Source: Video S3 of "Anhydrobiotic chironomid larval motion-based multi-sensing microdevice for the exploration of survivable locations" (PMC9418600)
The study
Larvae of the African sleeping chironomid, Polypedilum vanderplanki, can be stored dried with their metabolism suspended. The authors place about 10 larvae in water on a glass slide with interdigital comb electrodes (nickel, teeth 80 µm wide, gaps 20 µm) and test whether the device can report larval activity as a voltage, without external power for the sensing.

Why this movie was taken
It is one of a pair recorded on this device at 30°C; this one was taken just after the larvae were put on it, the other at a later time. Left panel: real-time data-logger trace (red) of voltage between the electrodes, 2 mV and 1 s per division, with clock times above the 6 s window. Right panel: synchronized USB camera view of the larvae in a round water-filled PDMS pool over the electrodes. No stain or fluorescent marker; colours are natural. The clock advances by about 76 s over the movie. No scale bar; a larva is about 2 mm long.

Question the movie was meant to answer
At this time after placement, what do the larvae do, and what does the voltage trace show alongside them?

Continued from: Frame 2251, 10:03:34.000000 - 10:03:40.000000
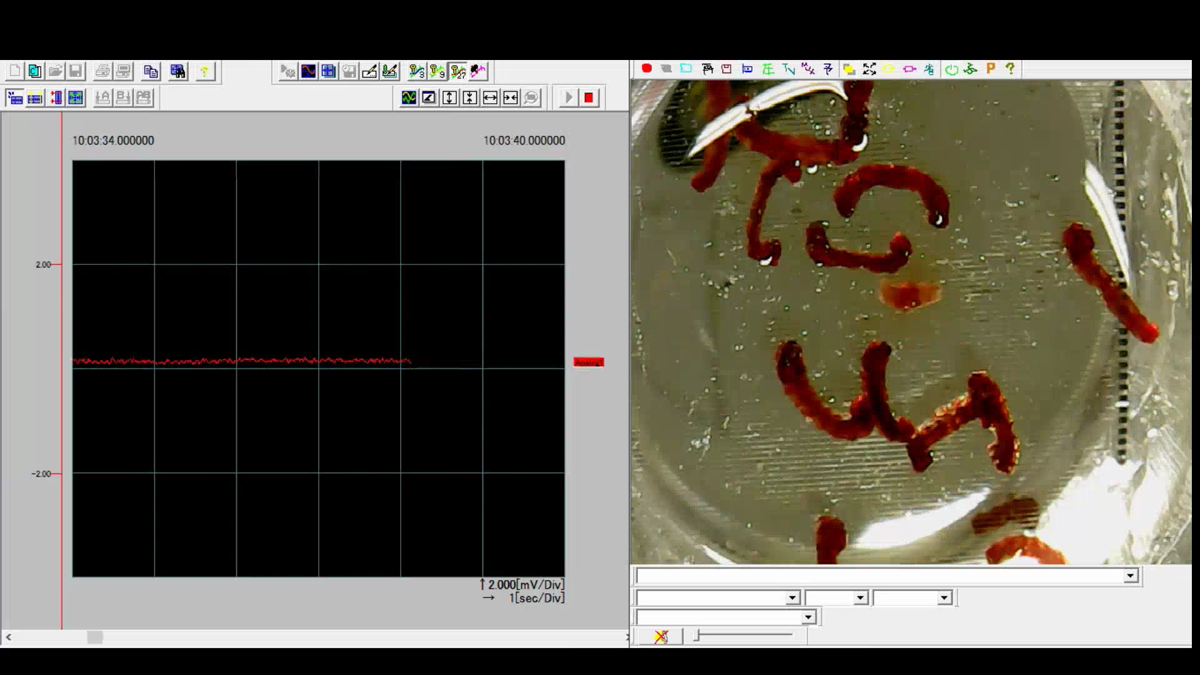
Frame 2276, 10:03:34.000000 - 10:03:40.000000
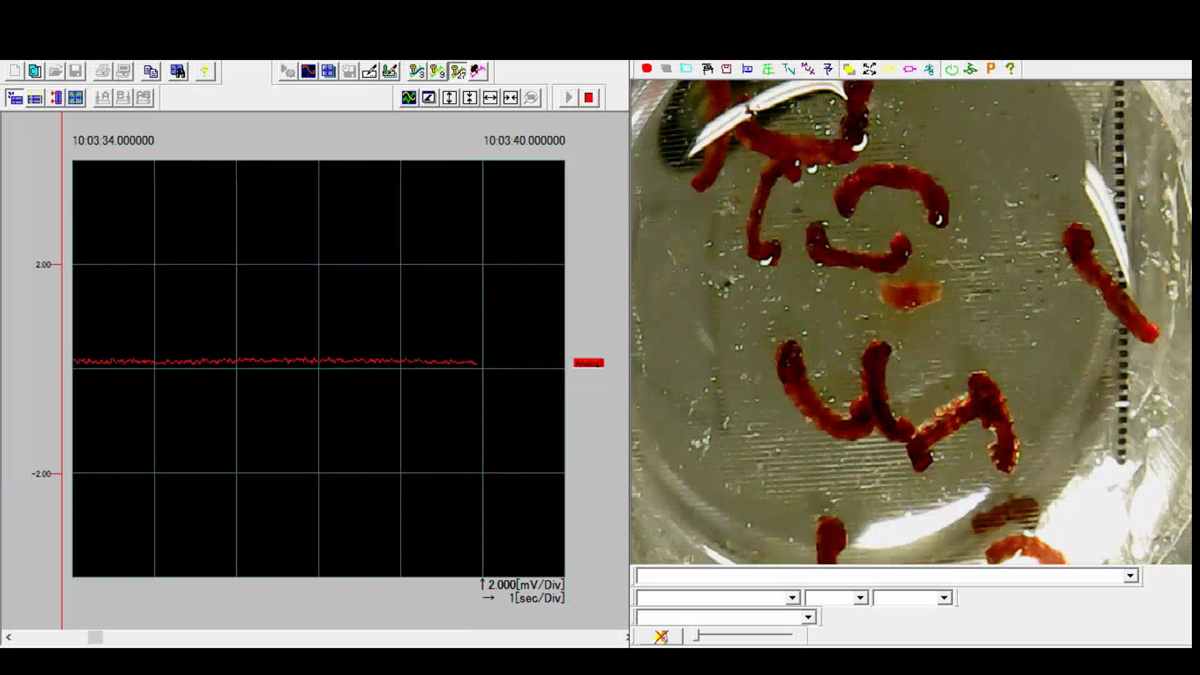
The larvae did not visibly change. About 0.8 s of new voltage has been recorded, and every larva keeps its fold, including the touching pair that shifted twice, with no twitch, stroke or head lift. This is long enough to have caught a swimming bend but too short to show recovery from drying.

The voltage stays roughly 0.1 mV above zero with the same fine ripple and does not climb further. Its slight sag at the end is ripple-sized, so the slow drift has at least paused while the bodies are still, which again ties it to no visible larval movement. A slowly settling nickel surface or the instrument remains its likeliest source.

Soon after placement, then, the group is almost immobile and the device gives no movement-linked signal. Incomplete rehydration is still my preferred guess, but this recording cannot exclude rest or death.

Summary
About ten *P. vanderplanki* larvae lie in water over nickel comb electrodes. In active chironomid larvae, muscles bend the body against pressurised haemolymph; such movement could unbalance the charged layers on the two combs and give a voltage. Here that machinery was almost idle: no larva swam or crawled. The bodies were not fixed, however. In one touching pair, a folded larva crept open by about 0.2 mm over the first 40 s, swung about 0.3 mm further at about 10:03:05–10:03:08, then shifted again with its neighbour at 10:03:13–10:03:16, partly swinging back. An end in the far cluster flicked outward by about 0.1 mm near 10:03:02–10:03:03 and stayed there, and several other ends crept by about 0.1 mm over the movie. The water beside a small central body grew more tinted. Voltage stayed near zero until about 10:03:17, then drifted to roughly 0.15 mV. Probably these are dried larvae only beginning to rehydrate.

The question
Just after placement, the larvae make only slow creep and a few small shifts, and the voltage trace is flat apart from ripple of about 0.1 mV and a late drift of roughly 0.15 mV, far below one 2 mV division. The windows starting 10:02:18 to 10:02:52 show the quiet baseline; those starting 10:02:57 to 10:03:14 show the cluster and pair shifting without a matching deflection; those from 10:03:15 to 10:03:34 show the drift. The movie answers clearly what happens at this time, but alone it does not show that the larvae are dry or alive. The companion recording helps: its logger clock reads about 2 h later, and its larvae are paler, longer at the same electrode scale and bending continually, while the voltage fluctuates more, with about eight times the power at 1–3 Hz. If these are the same larvae, death is unlikely for most, and incomplete rehydration is the better reading here. The pairing still does not prove that the larvae cause the extra fluctuation, since the baseline also differs, near 2 mV.

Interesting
1. The pair's swing follows 40 s of slow creep. This could be the first weak muscle contraction or passive unfolding as cuticle wets. I lean toward passive, with low to moderate confidence: in other work dried larvae become less rigid and straighter as they hydrate, and dead larvae swell like live ones for about the first 50 min (PMC8904844). Heat-killed dried larvae, filmed identically, should repeat passive shifts but not muscular ones.

2. The tint deepens beside the small central body, which broadens slightly, while open water stays unchanged. Soluble pigment, perhaps from dried haemolymph or a damaged larva, is probably diffusing out. Confidence in the spread is moderate, in its source low. Absorbance of the water, with intact and damaged dried larvae, would test this.

3. The voltage drift becomes clear about 2 s after the pair's second shift and continues while the pair is still. Material leaking from wetting tissue could alter the combs unevenly, or contact may have changed; nickel or instrument drift is likelier. Confidence in a larval origin is low. Test with water alone, dead larvae, and local conductivity measurements.

